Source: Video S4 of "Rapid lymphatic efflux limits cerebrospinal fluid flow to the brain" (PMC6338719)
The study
The authors infuse tracers into the cerebrospinal fluid (CSF) of mice and follow where they go, comparing outflow from the CSF with spread into the paravascular spaces, which run alongside blood vessels on and in the brain.

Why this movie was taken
Patterns seen in living mice differed from those in excised brains, so one animal was filmed through the intact skull before and after a lethal ketamine/medetomidine overdose. About 60 min earlier, 2.5 µL of the near-infrared fluorescent tracer P40D800 (200 µM) had been infused into the lateral ventricle on the other side. Single greyscale panel, fluorescence stereomicroscope, 30x; brighter means more tracer signal, over some tissue autofluorescence. The view is the cortical surface, including branches of the middle cerebral artery. One frame per 2.5 s; the printed clock gives time relative to the last breath, from -3:58 to 8:00 min. Scale bar 500 µm. The exact moment of the overdose injection is not marked in the frames shown.

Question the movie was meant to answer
Does the distribution of tracer at the brain surface, or the appearance of the vessels, differ before and after death, and if so when and where?

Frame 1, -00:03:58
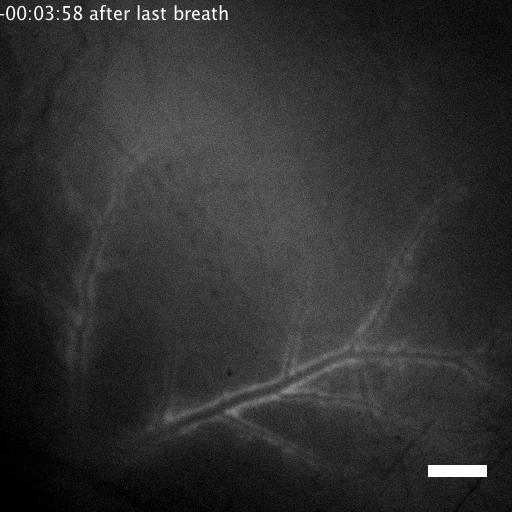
Pial branches of the middle cerebral artery run over the cortex inside sleeves of CSF-filled paravascular space, which connect with the subarachnoid space around them. In life, CSF is secreted mainly by the choroid plexus, passes from the ventricles to the subarachnoid space and drains largely out of the skull. Arterial pressure keeps the vessels distended, while the heartbeat and breathing move the surrounding fluid; how strongly this drives tracer along arteries is debated. The overdose will remove breathing, then circulation and arterial tone control, testing whether the paravascular pattern depends on a living circulation.

About four minutes before the last breath, tracer infused into the opposite ventricle has already reached this cortex and lies beside the arteries: paired bright lines flank the main trunk and follow its daughter branches, fading distally. The lumen between them stays dark, so the tracer is outside the bloodstream, and the trunk is wide and open, as expected of a perfused artery. Dark vessels without bright borders are probably veins, suggesting a preference for arteries. The diffuse haze between vessels may be autofluorescence or out-of-focus tracer, so it does not demonstrate entry into brain tissue. Whether the anaesthetic is already acting cannot be told from this frame.

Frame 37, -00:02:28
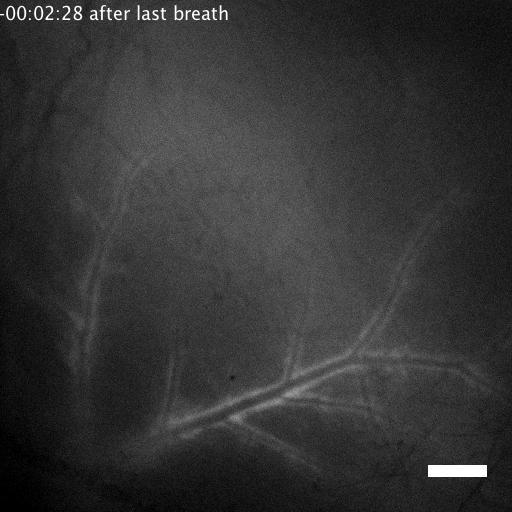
Tracer begins to accumulate in the proximal arterial sleeves while the animal is still breathing. Nothing rises until about -3:05. From then the trunk base of the middle cerebral artery, the small branch near it and the root of the neighbouring arterial tree all brighten by roughly 20-35% by -2:28, against about 5-10% in most of the cortex between and beyond them. The rise is gradual and strongest closest to where the arteries enter the view, which fits tracer arriving from deeper CSF along the arteries. Its timing suggests that the overdose is already changing breathing or pressures, but neither is recorded.

The small branch shows this most clearly: its borders are faint until about -2:58 and distinct from about -2:43. A small shift of the head near -2:48 sharpens some detail, but the total signal of the branch also grows, so focus alone does not explain it. The trunk keeps a wide, dark lumen of unchanged width, so arterial pressure is probably still sufficient to distend it, although a still outline cannot show whether blood is flowing. Neither constriction nor collapse is evident.

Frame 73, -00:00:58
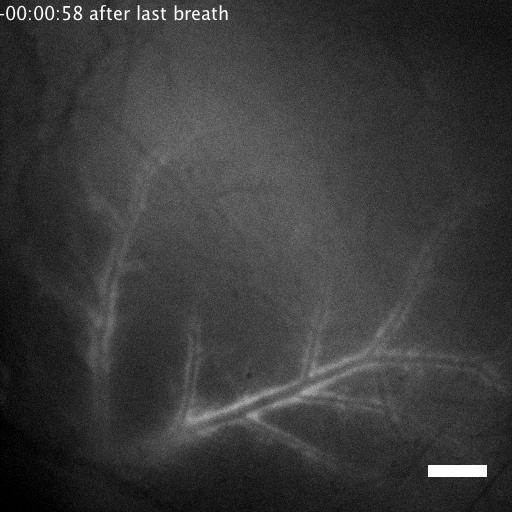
The proximal sleeves keep gaining tracer before breathing stops. Between -2:28 and -0:58 the trunk base of the middle cerebral artery and the root of the neighbouring tree each brighten by about 45%, while the cortex between arteries rises by roughly 10-20%. Along the small proximal branch the traceable tracer lengthens from about 0.5 to 0.8 mm from its origin, whereas the distal middle cerebral artery branches change little. The supply therefore seems to come from the proximal, basal side, gradually and without a sharp front.

The trunk's dark lumen stays open but becomes about 15-20% narrower, a change close to the resolution limit. Falling arterial pressure as the overdose deepens could narrow the artery and let CSF into its sleeve, though tracer glare over the vessel edge would look similar. The brain also shifts by roughly 150 µm in steps, probably because posture or breathing effort is changing, and the small branch blurs briefly at -2:13. Such movement and refocusing may exaggerate parts of the gain. They do not easily explain a rise that continues between the shifts on separate arteries. No collapse has begun.

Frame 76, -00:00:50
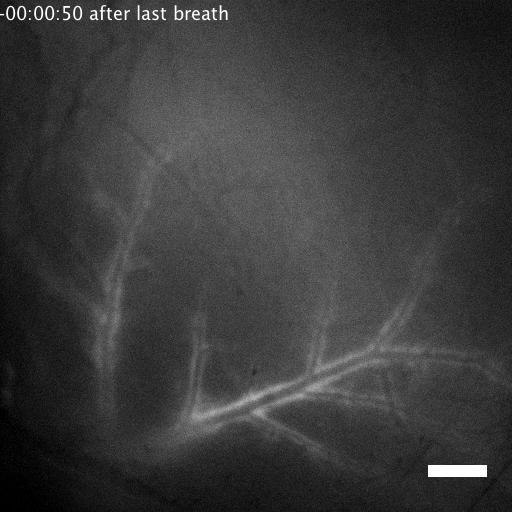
The paravascular tracer pattern changes little in these eight seconds. Tracer still flanks the middle cerebral artery trunk and the same daughter branches, with no front advancing outward and no brightening of the cortex between them. The proximal sleeves are at most about 5% brighter, which cannot be separated from movement. The trunk's dark lumen stays open and of similar width, so the artery has not collapsed, although flow itself cannot be seen.

The animal's head moves instead: the arteries and the surface speck shift together by about 50 µm, mostly within the first few seconds, and then nearly settle. An isolated breath or gasp under deepening anaesthesia could cause this, but breathing is not directly visible. The small proximal branch softens during the shift and then regains its paired borders, as a change in focus would do. The slow accumulation seen over the preceding minutes has neither accelerated nor reversed.

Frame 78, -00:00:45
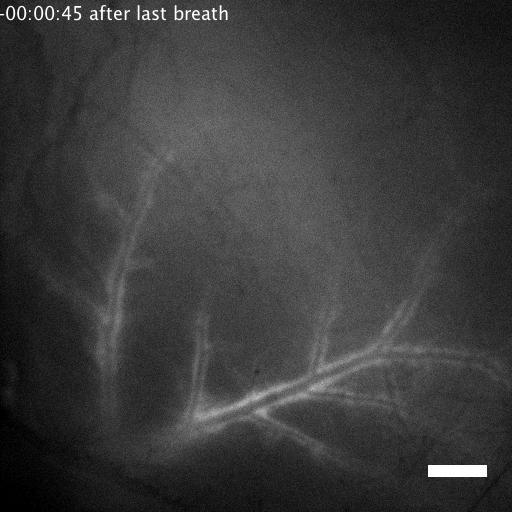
The animal makes a brief, forceful movement, probably an isolated deep breath or gasp, and its paravascular tracer pattern survives unchanged. At -0:48 all the arteries are displaced together by roughly half a millimetre and blurred by defocus. By -0:45 they are back within a few tens of micrometres of where they were. Because the separate arterial trees move as one, the head has moved, rather than the vessels contracting or fluid surging along them. As the overdose suppresses the brainstem respiratory rhythm, breaths often become sparse and laboured, which would fit this jerk. A muscle twitch or handling remains possible.

Afterward, tracer again borders the middle cerebral artery trunk and its branches, and the dark lumen remains open at similar width. The arteries therefore show no lasting constriction or collapse, and even this large movement has not visibly pushed tracer farther along their sleeves.

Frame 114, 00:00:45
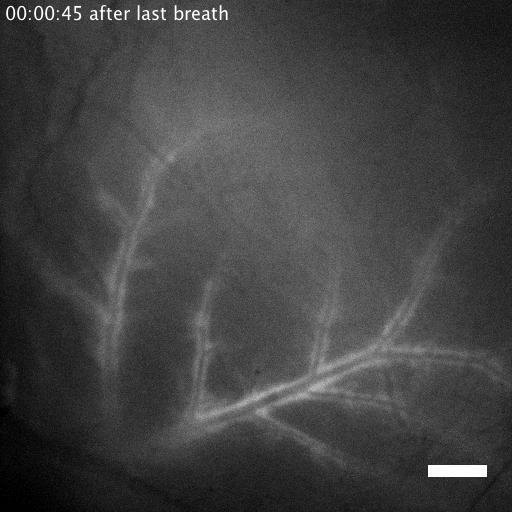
The tracer gain now moves outward along the arterial sleeves. At the trunk base of the middle cerebral artery the earlier rise levels off within about half a minute, while the outer part of the small proximal branch brightens by about a third, the arch of the neighbouring tree by nearly a fifth and the distal middle cerebral artery branches by about a sixth. The small branch is traceable roughly 0.1-0.3 mm farther, with most of that extension before the last breath. Proximal sleeves filling before distal ones fits supply from basal CSF. The advance continues through the last breath without a jump, so the end of breathing does not itself start it.

The brain is nearly still, which makes refocusing an unlikely cause. The trunk's lumen stays open at nearly the same width, so collapse is not needed for this slow spread. Probably, failing breathing and circulation alter intracranial and arterial pressures and favour CSF entering the sleeves; the movie cannot separate these causes. The cortex between arteries also brightens, by about a tenth, which may be tracer out of focus or light scattered from the sleeves.

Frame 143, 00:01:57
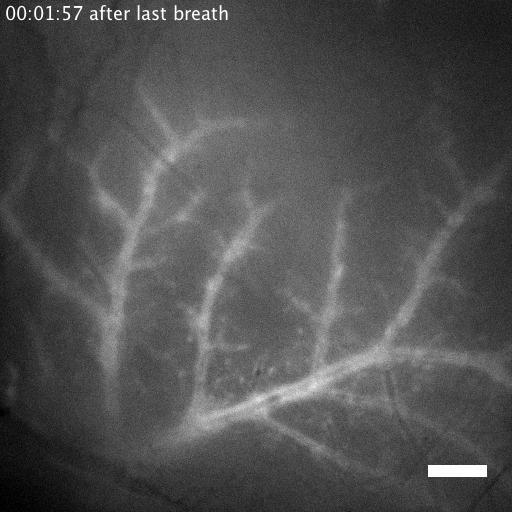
A wave of arterial narrowing and tracer filling now crosses the cortex, from the proximal trunk outward. The middle cerebral artery trunk narrows first, from about 0:52 to 1:07, its bright borders closing from roughly 120 to 90 µm proximally, with a dark remnant left. The small branch follows from about 1:00, the middle branch and neighbouring tree from about 1:12, and their far parts by 1:30-1:45. Tracer fills each segment as its lumen fades, advancing at about 40-60 µm/s along branches and nearer 95 µm/s along the trunk, far too fast for diffusion. Spots beside the trunk, probably sleeves of penetrating arterioles, appear from about 1:10.

A crescent of cortex 6-10% dimmer travels 10-20 s ahead of the filling, at about 40-50 µm/s (2.5-3 mm/min), passing between arteries as well as over them. Arrival on separate arterial trees follows straight distance across the cortex. Anoxic spreading depolarization, a wave that spreads at 1.5-9.5 mm/min in known cases (PMC9259534) and can constrict arteries and draw CSF into their sleeves (PMC10390554), fits best. Without electrical recording, a pressure-driven collapse spreading along the arteries remains possible. The crossing veins' lumens stay dark.

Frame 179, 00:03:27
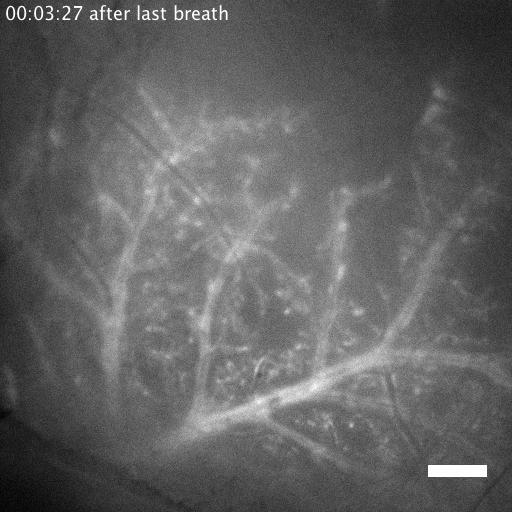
The tracer now passes from the main arterial sleeves into their finest branches and probably down into the cortex. From about 2:12, twigs and discrete bright spots multiply between the arteries; new ones appear fastest until about 3:00, while those already present brighten at a steady pace throughout. A twig from one middle cerebral artery branch lengthens toward its neighbour, and a distal cluster far from the trunk brightens. The many spots strengthen the reading of penetrating arterioles seen end-on, although some may be short surface twigs.

The parent sleeves hold their brightness but stand out less, because the cortex around them gains a quarter to a third in diffuse signal. Tracer may be passing downstream or being diluted by incoming CSF. The diffuse gain may be light scattered from fine or deep sleeves, or tracer entering tissue; this view cannot separate them. The branch lumens do not clearly reopen. Narrowing of small arterioles after anoxic depolarization could be drawing fluid inward. The crossing veins' lumens remain dark, but bright borders now appear along them, so tracer may also lie in the CSF beside veins.

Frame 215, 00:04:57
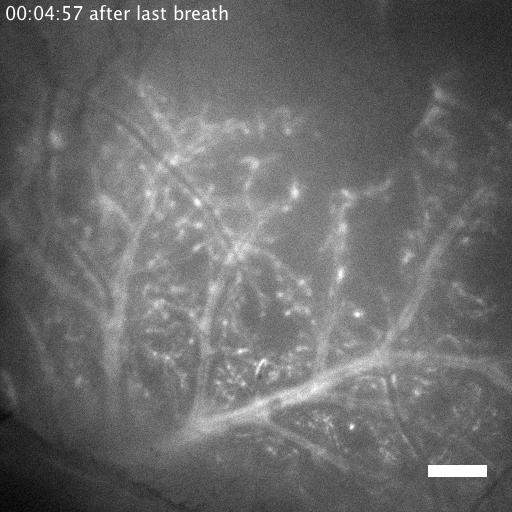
The tracer keeps filling the fine arteriolar network at an almost undiminished pace. No new front advances and the reach of the main arterial trees barely changes, but spots and short twigs at fixed positions grow about 50% brighter over their surroundings, slowing only in the last 15-20 seconds. The trunk holds its brightness. Several branch sleeves also hold theirs but lose contrast, as the diffuse cortical signal rises by another tenth or so. This fits continued transfer from parent sleeves into small or penetrating ones. The bright spots stay discrete, so most resolved tracer remains in narrow channels, although the diffuse rise leaves some entry into tissue possible.

The fast closing of the main arteries ended well before this, so a slower force must sustain the filling. Constricted small arterioles, pressures that are still equalising, or oxygen-starved cells that swell and draw in water could each do this; none is visible here. Sharper vein outlines suggest that focus exaggerates some of the gain. The crossing veins' lumens stay dark while their bright borders strengthen gradually, favouring some tracer beside them. The arteries do not clearly regain their open lumens.

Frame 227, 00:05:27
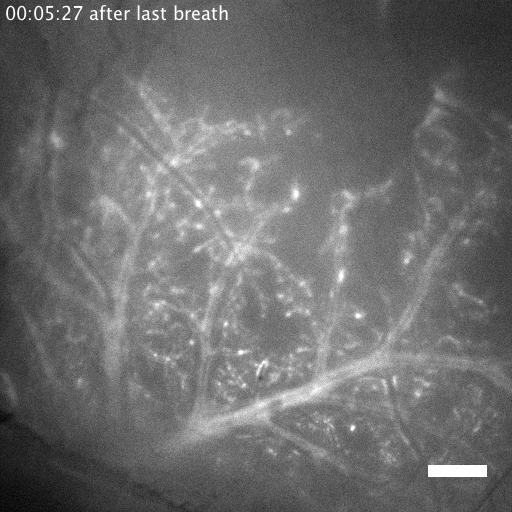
The filling of the fine sleeves slows but does not stop. In these 30 seconds no front advances and the arterial trees reach no farther, yet the spots and short twigs gain roughly another 8% over their surroundings, and the diffuse cortical signal edges up by 1-2%. The brain has shifted by about 10-15 µm, so refocusing could add to the crispness of the spots. The persistent direction of change across many of them favours continued slow transfer.

The pattern also does not reverse: tracer does not withdraw toward the trunk, and the narrowed arteries do not clearly reopen. With no sign of pressure returning to distend them, the sleeves probably keep the CSF they took in. Diffusion alone would carry a large tracer only tens of micrometres in this time, and less within tissue, which is compatible with the spots staying discrete. The crossing veins' lumens remain dark. After the rapid wave about a minute after the last breath, the driving force appears to be waning.

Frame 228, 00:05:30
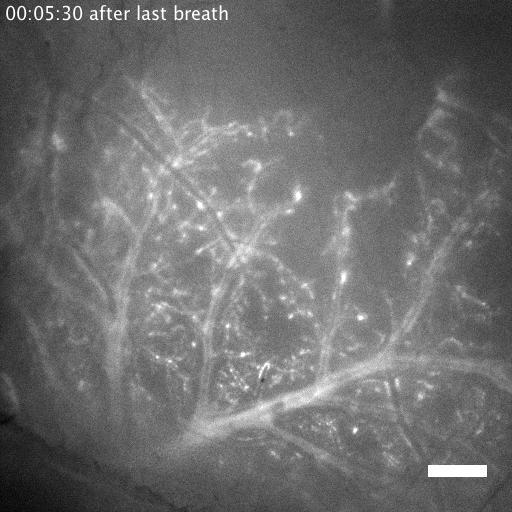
The tracer does not measurably redistribute in these 2.5 seconds. The whole cortex shifts by about 25 µm and comes into slightly different focus. Spots, twigs and arterial trees on both sides move together by the same small step, so this is movement of the head or a focus adjustment, not fluid moving through the sleeves. A breath is ruled out if the clock is right. Settling of the relaxed body or handling is more likely.

The new focus separates the upper arterial tree into finer, partly paired lines, and faint double borders appear along the distal middle cerebral artery branch. Some narrowed arteries may therefore keep a thin lumen, and part of the earlier change from cord to grain was probably focus. The vein crossing near the trunk shows slightly crisper borders, but these were already bright before the step, so only their sharpness is new. The fine arteriolar pattern persists unchanged in position.

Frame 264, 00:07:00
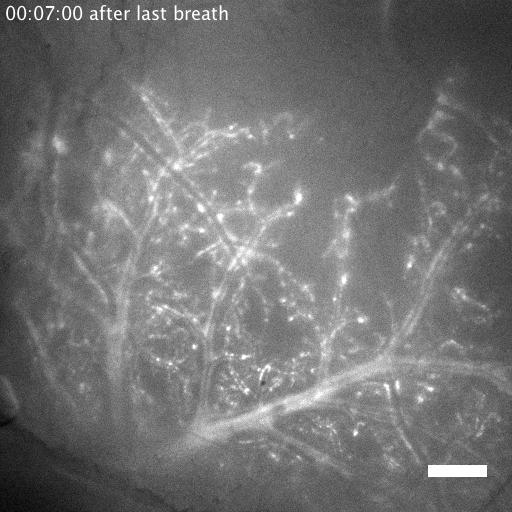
The tracer keeps shifting slowly from larger arterial sleeves into fine ones. The clearest gain is beside the branch that leaves the middle part of the trunk: an isolated bright spot becomes joined to it by a continuous twig about 350 µm long, emerging gradually from about 6:00 and holding its position. This connection strengthens the view that at least some spots are arteriolar sleeves, perhaps where a surface twig dives into cortex. Other spots brighten too, but the gain slows through the interval.

Meanwhile the parent branch narrows to a thinner, beaded line and its brightest spot fades, as if tracer is being passed on or diluted. Gradual refocusing could add to this, since fine borders sharpen elsewhere too. Paired lines with a dark centre along distal branches suggest residual lumens, but no clear re-expansion.

No front like the earlier surge appears. Small pressure differences or water uptake by swelling cells might sustain the slow transfer, but neither is visible. The crossing veins' lumens stay dark, between borders that remain bright.

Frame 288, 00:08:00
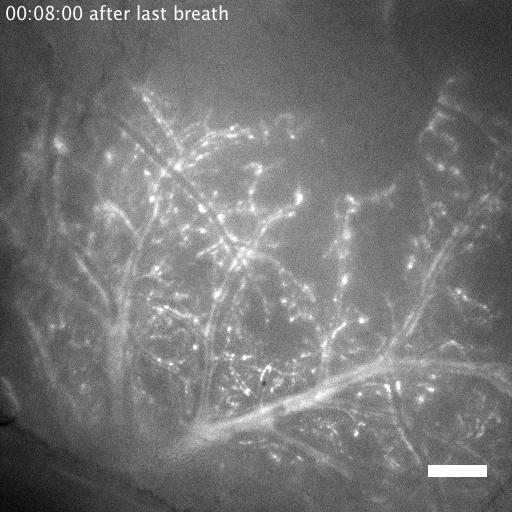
The tracer distribution has almost settled eight minutes after the last breath. No front advances, the arterial trees reach no farther, and the spots and twigs keep their positions without withdrawing toward the trunk. The spots and the diffuse cortical signal still rise by only a few percent in this minute, too little to separate from sharpening focus.

Paired borders with a dark centre gradually become clearer along the small proximal branch and the distal middle cerebral artery branch. These arteries probably retain narrow lumens that overlying tracer had hidden. Better focus or clearing of that tracer explains the change more simply than re-expansion, although slight relaxation of the wall is possible.

Within this one animal, tracer began to accumulate in proximal sleeves about three minutes before the last breath, spread outward, surged as a wave of narrowing crossed the cortex about a minute after it, then filled finer branches. The moving band of dimmer cortex favours spreading depolarization over simple loss of pressure, without proving it. The crossing veins' lumens stay dark. The spots remain discrete, but the diffuse signal between arteries has risen by well over half since the wave began, so some entry into tissue cannot be excluded.

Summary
Pial branches of the middle cerebral artery run in paravascular sleeves continuous with the CSF of the subarachnoid space. At -3:58 tracer bordered open, dark lumens. From about -3:05, before breathing stopped, the proximal sleeves brightened gradually and the trunk lumen narrowed slightly; a brief head movement at -0:48 left the pattern in place. Between -0:45 and 0:45 the gain moved outward along several arteries. From about 0:52 a wave of narrowing and filling spread from the proximal trunk to the branches, reaching the far arteries by about 1:45, at roughly 40-95 µm/s, too fast for diffusion. A band of 6-10% dimmer cortex ran ahead of it at 2.5-3 mm/min, also between arteries. This fits anoxic spreading depolarization that constricts arteries and lets CSF fill the space they give up; a spreading pressure-driven collapse remains possible. From about 2:12, twigs and discrete spots, probably sleeves of penetrating arterioles, filled steadily until about 4:40, then ever more slowly to 8:00. Thin paired borders late on suggest that some arteries kept narrow lumens. Spots stayed discrete, but the diffuse cortical signal rose too, so some tissue entry cannot be excluded.

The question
Yes. In this animal both the tracer distribution and the arteries differ clearly before and after death. Frames at -3:58 and -0:50 show tracer confined to borders of wide arteries, already brighter near the trunk in the later one. The 1:57 frame shows narrowed, cord-like arteries with tracer far along them, and 5:27 and 8:00 show the fine network. The main change came about a minute after the last breath, moving from trunk to distal branches; a slower gain began about three minutes before it. In another movie of the same study, a living mouse filmed about an hour after infusion showed almost no change around the artery over four minutes, so ordinary slow spread is an unlikely explanation. The movie answers when and where clearly, but why only partly. One animal, no blood pressure, heartbeat or electrical record, and changing focus limit causal claims and depth.

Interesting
First, a band of dimmer cortex swept ahead of the arterial narrowing, and separate arterial trees were reached in order of distance, the trunk before the branches. This could be spreading depolarization with active constriction, known to spread at 1.5-9.5 mm/min and to begin 1.7-3 min after asphyxia starts in rats (PMC9259534). I am confident of the order and speed, moderately confident of the cause. Recording cortical DC potential and arterial pressure, with a vasodilator applied, would separate it from passive collapse.

Second, branch sleeves lost contrast while fine branches brightened after 2:12, and a twig joined an isolated spot around 6:00-7:00. Tracer may pass downstream, or fresh CSF may dilute it, while the brighter cortex hides part of the parent signal. I am moderately sure. Two-photon depth imaging, with a second tracer given at death, would test this.

Third, the crossing veins kept dark lumens, but bright borders grew along them gradually from about 2:00 on. Tracer may have reached the CSF beside veins, so the pattern is not strictly arterial; another movie of this study shows tracer along surface veins 60 min after infusion. I have moderate confidence, since focus sharpened some borders. Labelling vessel walls and imaging fixed sections at timed intervals would decide.

